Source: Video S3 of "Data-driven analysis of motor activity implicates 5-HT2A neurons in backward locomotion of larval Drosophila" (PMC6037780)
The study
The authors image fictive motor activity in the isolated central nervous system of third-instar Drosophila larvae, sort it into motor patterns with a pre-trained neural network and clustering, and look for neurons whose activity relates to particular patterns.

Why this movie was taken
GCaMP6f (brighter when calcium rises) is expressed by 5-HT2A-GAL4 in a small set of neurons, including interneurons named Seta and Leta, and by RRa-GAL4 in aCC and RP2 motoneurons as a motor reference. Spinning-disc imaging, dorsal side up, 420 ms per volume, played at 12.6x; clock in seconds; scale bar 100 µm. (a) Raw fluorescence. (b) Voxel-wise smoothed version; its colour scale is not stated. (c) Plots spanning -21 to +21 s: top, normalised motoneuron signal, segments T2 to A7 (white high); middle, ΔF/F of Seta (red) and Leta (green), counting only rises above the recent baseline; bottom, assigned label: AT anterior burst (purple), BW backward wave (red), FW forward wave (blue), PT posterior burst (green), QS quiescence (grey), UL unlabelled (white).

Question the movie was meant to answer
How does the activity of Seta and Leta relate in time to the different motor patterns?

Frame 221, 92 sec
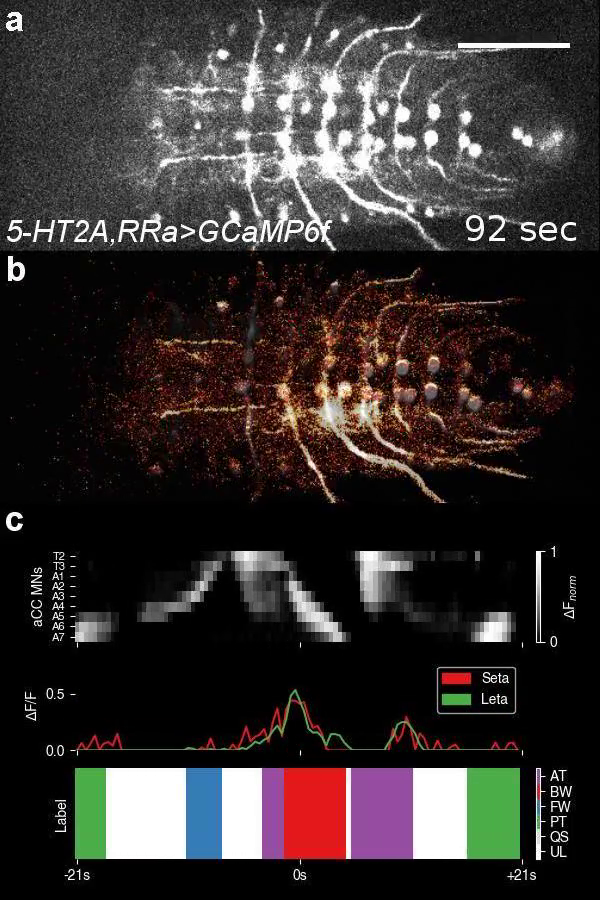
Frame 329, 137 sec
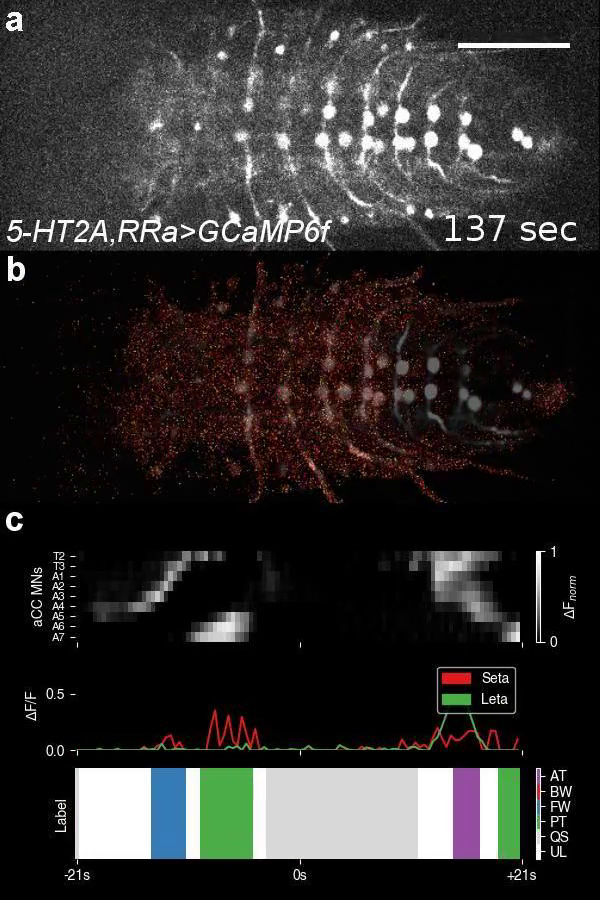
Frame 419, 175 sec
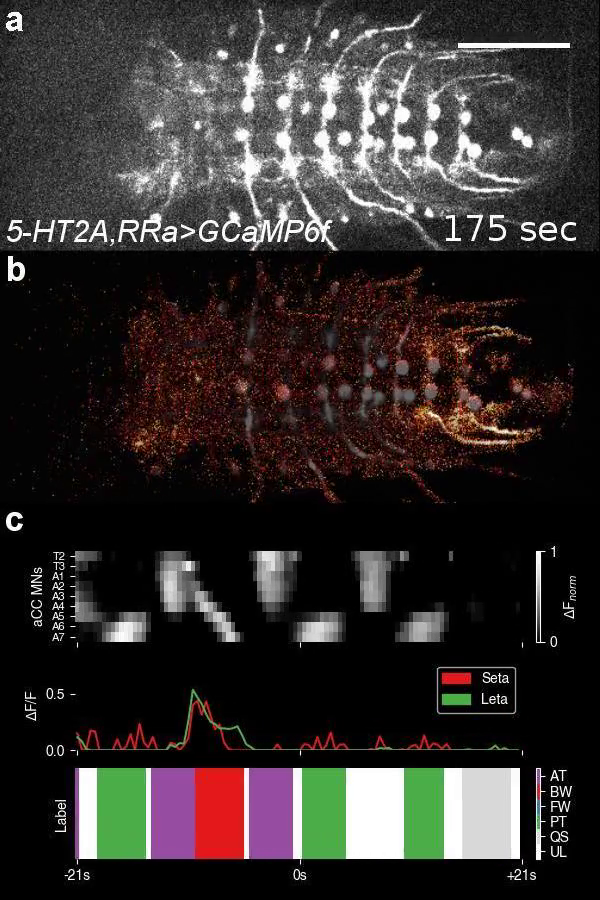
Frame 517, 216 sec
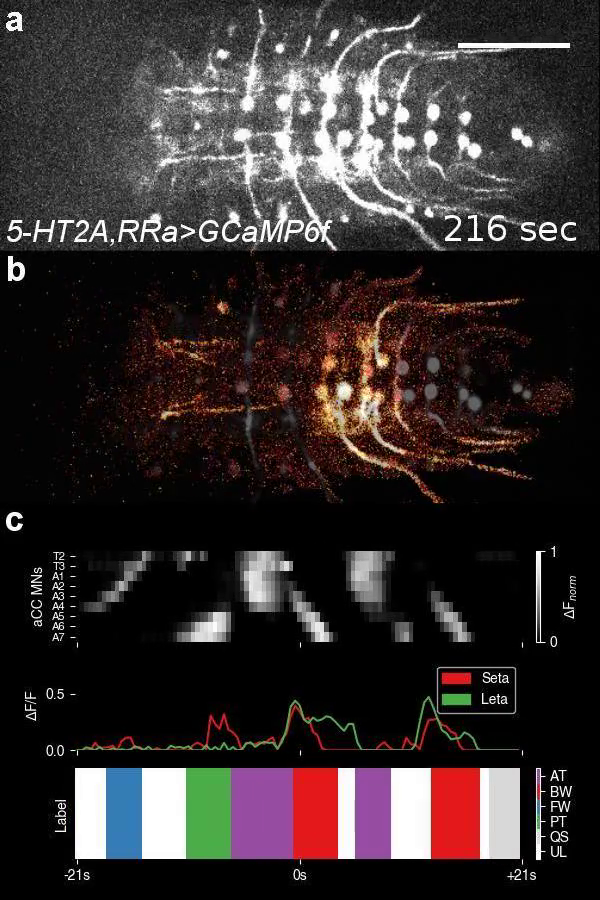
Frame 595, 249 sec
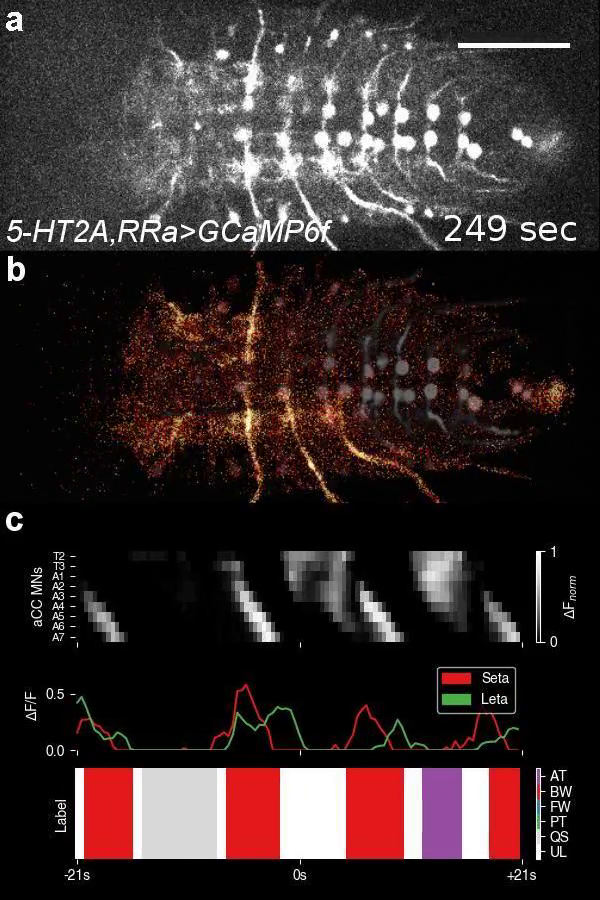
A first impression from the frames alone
Activity at the terminal tip outside the T2-A7 map, at times when A6-A7 are silent. Frames: diffuse signal at the tip is clearly raised at 63 s, 120 s, 192 s, 206 s and 249 s, and faint or absent during the long pause (35-52 s). At 63, 120, 192 and 249 s the A6-A7 rows are dark. At 63 s the anterior cord is active at the same time; at 192 s the tip precedes a forward wave by a few seconds; at 120 s it accompanies one. Neither the map nor the notes measures this region. Established: forward waves in isolated cords normally start in terminal segments including A8/9. Inference: A8/9 motoneurons or other 5-HT2A cells there may provide a hidden early phase, so that forward waves seeming to start at A4-A5 actually follow a terminal event. Alternatively it is a separate tail program.

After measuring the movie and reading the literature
Cord tip fires independently of the last segment
In one isolated fly-larva nerve cord, a spot at the very tail end brightened six times, five of them while the last mapped motor segment was nearly silent, so it does not copy that segment, and it did not reliably start forward waves.

The asymmetric-burst link rests on one animal and was found after looking, and no second movie of this genotype exists; the tests that would name the cell (A8/9 marker, 5-HT2A-only imaging) cannot be run here.

What is seen is solid. The tail end of this isolated cord has an active spot outside the T2-A7 map. It rises six times to about 1-1.5 times above baseline, decays over about 2 s, keeps its place with a core of about 22 x 15 um, and is flat in the two long pauses. Background and tissue position do not explain it. Smaller events begin at 26 s, before the frames named.

The spot does not copy its neighbour. At 5 of 6 large peaks A7 is nearly silent, and at the A7 peak of all 8 labelled posterior bursts the tip is at 0.04-0.35. The zero-lag correlation, -0.14, lies within its null. In the RRa-only and pan-neuronal movies the same measure finds tail regions that follow A7 at 0.87-0.88; these are contrasts of other genotypes, not repeats.

It is not a regular starter of forward waves. In 1 of 3 the tip stays silent through A7-A4; in the other 2 it rises as A7 fades. All 3 follow A6-A7 bursts visible on the map, so no hidden stage is needed.

A possible pattern is by burst type. 3 of 4 strongly left-right asymmetric anterior bursts carry tip maxima of 1.03-1.63; 0 of 7 weaker ones exceed 0.32 inside their windows. Shifted traces never match this difference (0 of 567), but windows extended by 1-3 s admit a 0.52 event after a symmetric burst and weaken the counts to p=0.088-0.242. The fourth asymmetric burst reaches 0.37, the overall asymmetry correlation is 0.16, and the 195 and 206 s peaks do not fit. The tip follows the anterior rise by 0.4-1.3 s. An independent tail rhythm is about as likely.

The paper partly holds this. Fig. S4a'' shows what appears to be the same preparation with a forward-dominant tip patch, uncommented, seen in 1 of 3 samples. My label means agree in direction (forward 0.63; 0.14-0.26 elsewhere; uncorrected p=0.023). Fig. S7 plots only T2-A7. Earlier work imaged A8/9 in forward waves and asymmetric events. What remains new is one unidentified tail element uncoupled from A7; driver, identity and cause are untested.

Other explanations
1. Hidden early phase that starts every forward wave (first reader's main idea). Against: in 1 of 3 waves the tip is at 0.04-0.06 through A7-A4 (74-81 s) and rises only at A3-A1; in 3 of 3 an A6-A7 burst is already on the map beforehand. For: in 2 of 3 the tip rises as A7 falls and stays up during A5-A4; the weak 7 s lead over A6-A7. Likelihood 0.1 as an obligatory trigger, 0.25 as an occasional contributor.
2. A8/9 motoneurons mirroring A7. Against: 5 of 6 peaks with A7 near zero; tip at 0.04-0.35 at 8 of 8 A7 burst peaks, while S1 and S2 tails do follow A7. Likelihood 0.05.
3. Focus, drift, bleaching or display scaling. Against: flat backgrounds, stable somata, exponential decay, quiet baseline. Likelihood 0.03.
4. Independent tail or visceral program overlapping motor patterns by chance. For: mixed timing, one animal, all exceptions above. Against: shift test, itself post hoc. Likelihood 0.4.
5. Non-neural source (cut nerve stump, glia, attached tissue). The blob is diffuse and nothing traces it to the neuropil. Likelihood 0.1.

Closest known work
PMC6037780 (source, opened): tip patch plotted as FW-dominant in S4a'', not discussed. Left as new: its silence at A7 burst peaks and its peaks in asymmetric anterior bursts.
PMC4637366 (nearest independent paper; passages opened): A8/9 ROIs, forward-wave onset in A8/9, asymmetry significant only in T3-A5. Same: forward waves and asymmetric events in isolated cords. Differs: segmental ROIs; no tip element dissociated from A7 in the passages read.
PMC9018013 (passages opened): A8/9 imaging and nerve recording, headsweeps, posterior bursts, posterior rhythmogenic module. Differs: no tail element firing with headsweeps in the passages read.
PMC4918770 (passages opened): single somata with varied phase relations to waves. Same kind: cells not locked to the local segment. Differs: no 5-HT2A tip cell in the passages read.
PMC4446794, PMC3156121: listed by search only, not opened.

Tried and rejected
Obligatory early phase of forward waves: fails in 1 of 3. A7 mirror: rejected. Cross-correlation with T2-A7: only marginal 7 s leads over A6-A7. Partner-cell search: raw r of 0.18, 0.21 and 0.14; only the lateral anterior spot passes its 95% null, barely, after selection; no ascending process found. Whole-movie absolute asymmetry: r=0.16. Window and threshold variation weakens the asymmetric-burst count to p=0.088-0.242 in several settings. S8 unusable.

